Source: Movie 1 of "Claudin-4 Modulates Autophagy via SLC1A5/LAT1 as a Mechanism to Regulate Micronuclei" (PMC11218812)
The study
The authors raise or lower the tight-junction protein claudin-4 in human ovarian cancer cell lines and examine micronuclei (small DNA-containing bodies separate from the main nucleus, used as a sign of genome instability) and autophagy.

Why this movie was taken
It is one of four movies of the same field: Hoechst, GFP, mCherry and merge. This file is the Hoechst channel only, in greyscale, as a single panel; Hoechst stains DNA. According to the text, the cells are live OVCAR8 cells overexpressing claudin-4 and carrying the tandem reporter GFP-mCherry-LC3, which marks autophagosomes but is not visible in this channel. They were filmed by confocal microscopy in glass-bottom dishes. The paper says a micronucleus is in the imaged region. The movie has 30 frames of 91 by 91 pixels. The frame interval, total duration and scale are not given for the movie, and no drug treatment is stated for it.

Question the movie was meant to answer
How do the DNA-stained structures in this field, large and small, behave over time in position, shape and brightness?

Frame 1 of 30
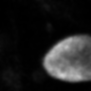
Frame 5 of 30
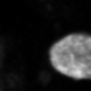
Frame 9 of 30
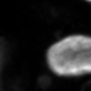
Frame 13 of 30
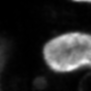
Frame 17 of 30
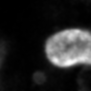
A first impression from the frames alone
The micronucleus candidate gains Hoechst signal at nearly constant size and parts company with its mCherry-LC3 signal. Seen: the body is barely detectable in frame 1, clearly outlined from about frame 9, and brightest in the last third, with a round shape and even, textureless staining. The earlier notes measured about a fourfold rise by frame 27, far more than in the nucleus, and recorded that mCherry-LC3 rises until about frame 13 and then declines. Established: Hoechst fluorescence depends on DNA binding and local pH, and the dye is a weak base. Inference: focus may explain the early rise but not easily the later divergence. Possible causes are loss of acidity, a leaky or opening envelope that improves dye access, or dye trapping in an acidic vesicle with no DNA. The last would mean the body is not a micronucleus. The absence of chromatin texture, unlike the main nucleus, keeps that possibility open.

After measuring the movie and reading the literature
Presumed micronucleus brightens in DNA dye unexplained
In one body in one film, called a micronucleus inside an autophagosome by the authors, the DNA-dye signal grew three- to fourfold without growth in size and without a matching rise in its red autophagy label; shifting focus and slow dye uptake are the likeliest causes, but neither was proved.

This concerns one body of one, in one field; the four films are its channels. The cause of what follows is untested: no z-stack, dye-equilibration record, pH probe, DNA marker or unstained control exists.

What is seen. A round body about 5.4 um across is strongly mCherry-positive, darker than the cytosol in GFP, and stained by Hoechst at a tenth to a quarter of the nucleus. Its Hoechst rises three- to fourfold by frame 26, while the nucleus gains under a third. It does not grow. mCherry dips, peaks near frame 13 and falls. The first reader's break at frame 13 is not there: the Hoechst/mCherry ratio climbs throughout, about 3.5-fold by trend. Both channels and the nucleus dim together at the end.

Is it focus? Partly. Early on, the mCherry edge sharpens, nuclear texture rises, blurred structures fade and a GFP shadow deepens in step with Hoechst (r=0.94). Focus alone has trouble: in frame 1 mCherry is at 86% of its frame-13 level but Hoechst at 33% of it. Across four simulated shapes, that needs the colours focused at least 1.7 um apart. I first argued that constant size also rejects focus; further simulation shows this is true of a sphere but not of a flattened body or column. Focus with a colour offset therefore remains a serious rival, at about 28%.

Mechanism is inference. Lost acidity should restore GFP, unless digested; gross rupture should admit cytosolic GFP. Neither is seen. Protonated Hoechst is dim, weakening pure acid trapping, but low, nearly even staining leaves a DNA-poor vesicle possible. Other red puncta show only a slight Hoechst excess, 1.27 against 0.26 in controls, within scatter. The likeliest account, at about 50%, combines focus, slow dye loading and some mCherry loss. Its weak points: nuclear Hoechst rises unevenly, 131, 147, 138, then 165, and other red in the field barely bleaches.

In the paper, Fig. 2G-H supports a micronucleus moving with an autophagosome that encloses it. The kymograph shows the Hoechst band brightening and a dark GFP stripe, without comment. By the paper's own reporter logic, a GFP-dark, mCherry-positive body would be a fused autolysosome. Figs 1, 3 and 6 do not show this film. The nearest paper opened, PMC10112964, already describes micronuclei with LC3 and LysoTracker. What remains is one unexplained dye time course.

The useful lesson is a caution for this film: Hoechst brightness in this body should not be read as DNA content. Z-stacks after dye equilibration, bead-calibrated colours, H2B and LAMP1 would settle it.

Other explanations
A. Focus with an axial offset between colours, alone: about 28%, raised after the new simulation. For: GFP shadow r=0.94, shared fluctuations, constant radius allowed if flattened or column-shaped. Against: needs an offset of 1.7 um or more. No bead calibration exists to test it.
B. Loss of acidity: about 3%. For: DNA-bound Hoechst is dimmer when the dye is protonated. Against: GFP should recover; instead the body gets darker relative to its surroundings. Escape: GFP already digested.
C. Envelope or chromatin opening improves dye access: about 7%. For: rise at fixed size. Against: no step, no inflow of cytosolic GFP. A slow change is untested.
D. Weak-base trapping in a DNA-poor acidic vesicle as sole cause: about 8%. For: GFP-dark, mCherry-filled, Hoechst at most about 0.28 of nucleus, nearly even stain; other red puncta have slightly positive mean Hoechst contrast (1.27 vs 0.26). Against: protonated Hoechst is dim; the puncta excess is small beside the body's signal, though blur dilutes it.
E. Spill-over, autofluorescence or blue mCherry product, or anything else: about 4%. Simple spill-over is contradicted by the changing ratio; no unstained control.
F. Ingested apoptotic or cell-in-cell fragment: a question of identity, compatible with A-D and untested. Likewise 'micronucleus' is the authors' label; no chromatin or lamin marker is in the film.

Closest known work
Nearest opened: PMC10112964 (passages). Micronuclei in mouse fibroblasts containing DNA and LC3 with LysoTracker, read as autolysosomes. Same: DNA-positive body in an LC3-positive, apparently acidic compartment. Differs: no Hoechst time course in those passages. What is left as new is only the time course: Hoechst rising against mCherry in one body, cause unknown.
PMC5596573 (opened, passages): LC3 colocalises with micronuclei; no dye time course found.
PMC6413746 (opened, passages): extranuclear DNA with LC3 and LAMP1, removed by DNASE2A; predicts DNA loss, not a rising stain.
PMC7674423 (opened, passages): Hoechst 33342 fluorescence depends on protonation, DNA and membranes; solutions, liposomes, bacteria.
PMC7822940 (opened, passages): entotic vacuole pH and LC3; relevant to identity only.
PMC11933925 (opened, passages): LC3 and membrane-enclosed micronuclei; no dye kinetics found.
PMC3967805: search entry only. Rello-Varona 2012: seen only as a citation.
Searches in checks returned no report of a micronucleus gaining Hoechst inside an autolysosome; the search covers titles and abstracts only.

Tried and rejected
Simple display scaling: nucleus and background do not follow. Nuclear glare: nearby cytoplasm median is 1-2. Growth: none. Divergence starting at f13: ratio rises throughout. Complementary Hoechst/mCherry pattern inside the body: pixel correlation -0.57 to +0.66, not consistent. General mCherry bleaching as full cause: other red hardly falls. My own first claim that constant radius rejects focus: holds for a sphere or elongated body, fails for a flattened body or column. My use of the nuclear rise as a loading curve: weakened, it is not monotonic. My by-eye claim that other red puncta lack Hoechst: measured, a small excess within the scatter of controls.

